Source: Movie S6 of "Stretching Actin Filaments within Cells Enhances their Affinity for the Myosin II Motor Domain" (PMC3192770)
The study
The authors express GFP-fused myosin motor domains in living Dictyostelium discoideum cells and compare where they sit relative to actin filaments, including when the cell cortex is mechanically deformed.

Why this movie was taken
It is a parallel experiment to aspiration of cells carrying a myosin II motor probe. Here wild-type cells express the motor domain of a myosin I (myoB) without its light chain binding domain, fused to GFP, with two point mutations expected to raise its affinity for actin (S332D and G607A; the caption prints G697A). Part of a cell is sucked into a glass micropipette, which enters from the right (inner diameter 3 µm, suction 2.5 kPa in the method). Top panel: transmitted light. Bottom panel: confocal GFP fluorescence (green), showing where the probe is; actin is not shown. Playback is 50× real speed; the frame interval is not stated, and no clock or scale bar is visible in the first and last frames.

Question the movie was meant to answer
How is the myosin I motor probe distributed in the cell, inside and outside the pipette, and does this change during local aspiration?

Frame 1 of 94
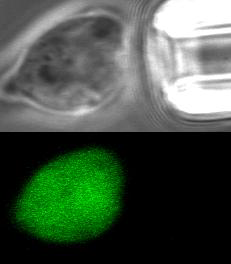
This Dictyostelium amoeba is still undeformed: its rounded body lies just outside the pipette mouth, with no lobe drawn in. Beneath its plasma membrane, a thin actin cortex, crosslinked and continually turning over, resists deformation and bears tension. Full-length myoB, a single-headed motor, normally links actin to membrane through its tail. The probe keeps only the motor domain, so it cannot anchor to membrane that way or assemble into filaments; any local enrichment should mainly reflect binding to actin, which the two mutations are expected to strengthen.

Suction will pull on one patch of cortex, stretching it and perhaps detaching membrane from it. In other work, full-length myosin II gathers in aspirated Dictyostelium lobes; the test here is whether a myosin I motor alone recognises the strained actin.

At this baseline, the probe fills the cytoplasm and forms no bright cortical rim, even on the side facing the pipette. Most of it is therefore probably freely diffusing or only briefly bound, although a thin bound layer could be lost at this resolution. The modestly brighter interior region may be thicker cytoplasm or the nucleus, while dimmer spots are probably organelles that exclude the probe. The tapered end away from the pipette may be a trailing tail, but one frame cannot establish polarity.

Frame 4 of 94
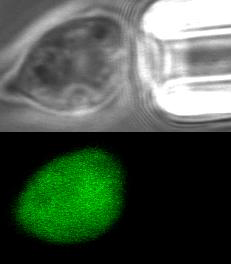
The cell remains unstrained: the pipette has been brought closer, but the cortex facing it keeps its curve and no lobe has entered the mouth. This interval therefore extends the baseline, and the approach alone recruits no visible probe to the near cortex. Any later enrichment could then be compared with this state.

Inside, the cytoplasm is active. Dark granules shift, and a rounded vesicle outline becomes distinct near one side of the cell. It may be a contractile vacuole bladder or an endosome, carried or swelling into focus; transmitted light cannot distinguish these. The probe's dim patches also change, as expected if organelles displace a soluble protein as they move.

The brighter region persists on the pipette-facing side without sharpening into a rim. A motor domain plus GFP is roughly 100 kDa, too large to enter nuclei readily by passive diffusion, so organelle-poor cytoplasm is a likelier explanation than the nucleus suggested earlier.

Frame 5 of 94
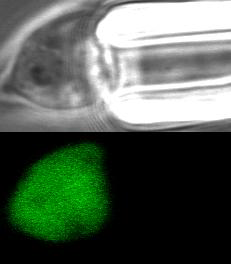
The pipette now appears to have reached the cell, and the near cortex is yielding to contact: its rounded face has become a flatter, slanted edge matching the pipette mouth. The body is slightly shorter along the pipette axis and its far edge has shifted away, so the cell is being pushed and compressed. No probe-filled lobe extends into the bore, so aspiration itself is not yet visible.

The cortex probably bends here while incompressible cytoplasm redistributes, a mainly passive response to indentation. The motor probe forms no rim along the flattened face, and its broad brighter region simply remains nearby. Contact has therefore caused no detectable recruitment so far, although binding and actin remodelling may need longer.

Near the side of the cell, a dim notch in the probe matches a bright, vesicle-like body in transmitted light, supporting the earlier view that organelles exclude the probe. It may be the vesicle seen before, displaced or changed in focus.

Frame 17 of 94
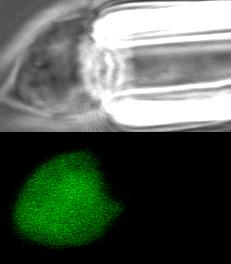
The cell has begun to yield to suction: a small, probe-containing protrusion now points into the pipette mouth, and its curved leading edge has advanced just inside the bore. It grew gradually from the flattened contact face while the cell's far end shifted slightly toward the pipette. Suction is probably bending and stretching this patch of cortex as cytoplasm flows in behind it, with cortical tension limiting the advance. An actively extended pseudopod could contribute, but the location favours suction.

The myosin I motor probe enters with the cytoplasm but forms no bright cap. The protrusion is dimmer than the body, as expected for a thin tip filled with mostly soluble probe, so early deformation has caused no detectable recruitment. The probe tapers toward one side of the mouth, whereas the transmitted-light edge spans more of it; a probe-poor region or different focal planes could explain this.

The dim notch beside the vesicle has filled in, consistent with that organelle moving away or leaving focus.

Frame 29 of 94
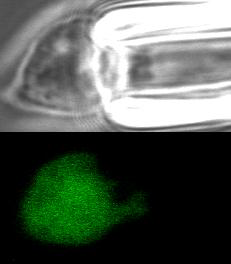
The cell has moved from a dimpled, yielding cortex to a true aspirated lobe: a probe-containing process with a broader head now lies well inside the bore, with a matching dark zone in transmitted light. Over the interval its tip gains roughly 2 µm, taking the bore as 3 µm. The advance looks like a pause followed by a sudden rush, but the pipette and focus shift just then, and the body looks brighter and broader while the process looks thin. The pause, and part of the rush, are therefore probably a change of confocal plane; the growth itself persists after the image settles. The cortex is probably softening or losing its hold on the membrane, or the mouth sealed better as the pipette shifted, letting cytoplasm flow in. The far end of the body has drawn toward the mouth.

The motor probe remains dimmer in the lobe than in the body and forms no cap at its tip, as expected for mostly soluble protein carried by flow. The probe-poor gap beside the neck has grown; an organelle or the confocal plane could account for it.

Near the pipette lip, a rounded dark vesicle became distinct and then vanished, possibly a contractile vacuole discharging, though loss of focus is equally plausible.

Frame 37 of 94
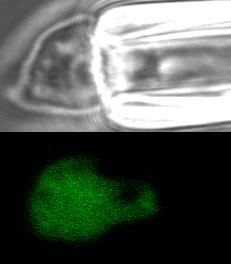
The lobe is now filling out more than racing forward: its tip creeps deeper into the bore while the process thickens and the cell's far end draws toward the mouth. Suction is probably still moving cytoplasm through the neck, with slow advance reflecting resistance from the cortex and from crowded contents. Part of the apparent gain comes in two sudden steps when the pipette or focus shifts, but creep and thickening continue between and after them.

The probe-poor gap beside the neck has become enclosed, as a dim strand of probe now bridges its open side. The strand appears after those shifts, while the image is steady, which favours a vacuole or other organelle inside the lobe, with cytoplasm squeezed around it, over a simple gap outside the cell.

The motor probe has brightened at the tip to nearly the level of the body, but as a broad patch rather than a thin cortical cap. Most of the brightening accompanies the shifts, so a better-placed confocal plane and a thicker tip explain it more simply than binding to newly assembled actin, which remains possible. The rest of the cortex still shows no rim.

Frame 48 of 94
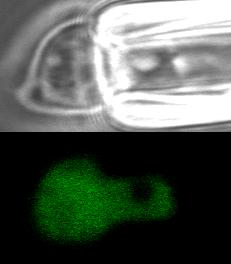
The aspirated lobe keeps growing by slow, fairly steady creep: its tip moves deeper into the bore, the neck thickens, and the far end of the body draws toward the mouth. Cytoplasm is therefore still being transferred into the lobe, probably as the cortex yields and remodels under sustained suction, although cortical slippage along the glass could contribute.

The probe-poor gap moves inward too, but only a little over half as far as the tip, so it already lags the flow. It becomes rounder and now coincides with a bright oval body in transmitted light. This strongly supports an organelle inside the lobe, likely a large vacuole or endosome, dragged inward while cytoplasm slips past it. It neither collapses nor discharges here, so its identity stays open. In the body outside, a different bright vesicle breaks up and disappears early in the interval, perhaps a discharging bladder, perhaps one leaving focus.

The motor probe fills the space between the lobe organelle and the tip, making a crescent that could be mistaken for a cap. It is no brighter than the body and not concentrated along the membrane, so exclusion by the organelle explains it better than recruitment to strained actin.

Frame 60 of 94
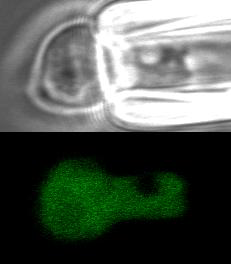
The lobe keeps lengthening at a slow, slackening creep and widens until it nearly fills the bore, while the cell's tapered far end draws in and becomes blunter, so the body outside is still supplying cytoplasm and membrane. The cortex is probably remodelling or slipping enough to permit this, while still preventing a rapid inrush.

The large organelle at first moves inward with the lobe, then nearly stalls while the tip continues, so the probe-filled space ahead of it widens further. Cytoplasm is passing around the organelle, which now lies close to one wall and may be pressed against the glass-facing cortex or held by cytoskeleton. Its bright body looks smaller and rounder in transmitted light, but the probe-poor gap persists, so neither emptying nor fusion is established.

Despite the longer strain, the myosin I motor probe fills the tip broadly at about body brightness, without a cortical rim. A faint dim region in the body could be the nucleus or another organelle excluding it.

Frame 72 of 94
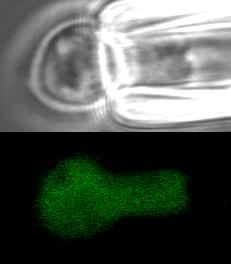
The organelle in the aspirated lobe has now disappeared, probably a contractile vacuole emptying through the plasma membrane. It shrinks and fades nearly in place beside the pipette wall, in transmitted light and as a probe-poor gap together, and cytoplasm carrying the probe fills its space. That strengthens the case for emptying that was open before, although the organelle could also have drifted out of both focal planes. In the body, a new bright vesicle appears with a matching dim spot in the probe, perhaps another bladder filling, so water regulation may be continuing under suction.

The lobe tip hardly advances and the body keeps its size, so the creep has nearly stalled; cortical tension and crowded contents now probably almost balance the suction.

With the organelle gone, the probe's apparent crescent dissolves into an even fill, confirming that exclusion shaped it. The myosin I motor still forms no distinct rim or cap on the strained cortex.

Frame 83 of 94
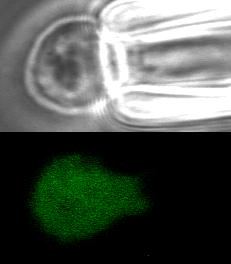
The aspirated lobe is now retracting, so the near balance of the last interval has tipped toward the cell. Withdrawal starts abruptly, without any visible pipette movement, then continues through roughly half the lobe's length while the body outside widens and its far edge moves outward, as expected if cytoplasm is flowing back.

The middle of the tip retreats slightly ahead of its edges, leaving two short probe-filled horns along the glass. One then catches up while the other trails, so the end is now slanted, with a single lagging corner. The lobe's sides therefore probably stick to or drag on the wall, unevenly, while the centre is pulled or pushed back. Contraction by the cell's own myosin II is a good candidate: in other Dictyostelium cells sucked into the same size of pipette, actin and myosin II accumulate in the retracting lobe, and their contraction is thought to withdraw it (PMC6449030). Reduced or reversed suction would look similar, and neither pressure nor myosin II is visible here.

The myosin I motor probe stays fairly even from body to lobe, with no rim at the retreating edge. Retraction therefore involves no detectable concentration of this motor.

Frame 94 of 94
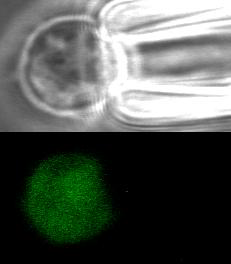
The cell has now pulled its lobe almost entirely out of the pipette and rounded up at the mouth. Withdrawal is quick at first, then slows as the last trailing point lingers along one wall before shrinking to a small corner. This lopsided finish supports local adhesion or drag on the glass. The body's far edge moves outward as cytoplasm returns, so the large deformation was reversible. Cortical contraction, probably by endogenous myosin II, could drive this, but falling suction remains possible.

The myosin I motor probe returns with the cytoplasm and leaves no bright cap or rim on the recovering face. It brightens broadly inside the body near that face, much as at baseline, suggesting thicker or organelle-poor cytoplasm; a dim patch roughly matches a bright vesicle. Across the whole cycle, aspiration causes no detectable cortical enrichment of this motor, although weak or brief actin binding could escape detection.

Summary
A Dictyostelium cell resists suction with its actin cortex, a thin, tense network under the membrane, while cytoplasm flows wherever that network yields. The movie has no clock and no stated frame interval, so times are frame numbers. The cell is undeformed at frames 1–4 and flattened by contact at frame 5. By frame 17 a small protrusion enters the pipette, and by frame 29 it is a true lobe; its apparent sudden jump at frames 25–27 coincides with a pipette and focus shift. It then creeps inward through frame 60 as the body outside shrinks and its tapered end blunts. The advance nearly stalls by frame 72, at a lobe length of roughly two bore widths, about 6 µm, probably because cortical tension and crowded contents balance suction. Retraction starts abruptly at frame 73 and is almost complete by frame 94, when the cell is rounded. Contraction by endogenous myosin II could drive this, as reported for other aspirated Dictyostelium cells (PMC6449030), but falling suction is not excluded. Throughout, the myosin I motor probe follows the cytoplasm, excluded only by organelles, as expected if most of it is soluble or briefly bound.

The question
The myosin I motor probe is diffuse through the cytoplasm, both outside and inside the pipette, and aspiration does not visibly change this. Frame 1 gives the unstrained baseline, without a cortical rim. Frame 37 shows a bright-looking tip, but it is no brighter than the body, and an organelle-shaped gap behind it creates that impression; at frame 72 the gap is gone and the lobe fills evenly, without a cap. Retraction brings no enrichment either, through frame 94. The study's companion movie of the myosin II motor probe (Movie S5) shows what recruitment looks like: a cortical rim, and a tip that reaches about four times the cell interior during retraction. Here the tip stays at or below the interior level. The movie answers clearly for strong recruitment, in this one cell. It answers only partly for weak or brief actin binding, because actin is not shown, the image is noisy with soft cell edges, and fluorescence dims overall, partly in steps when the focus shifts and partly gradually, probably through bleaching.

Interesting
First, the lobe retracts after stalling, with two short horns along the glass at frames 73–80 and one trailing corner from frame 83. The cell may contract actively while its sides adhere or drag. I am confident of the retraction, but only moderately of its cause. Recording pressure, repeating it in myosin II-null cells and coating the glass would test this.

Second, a large organelle in the lobe lags behind the flow, then shrinks and vanishes between frames 60 and 72, in both channels. It may be a contractile vacuole discharging, perhaps hastened by suction. I am moderately sure that it emptied, less sure of its identity. A vacuole marker such as dajumin, with z-stacks and varied osmolarity, would help.

Third, the tapered end is lost by frame 72 and the cell is round by frame 94. Aspiration may erase polarity, or the drawn-in membrane and cortical tension may simply round the cell. Confidence is low, because polarity was never established. Tracking a leading-edge marker before and after release would distinguish these.

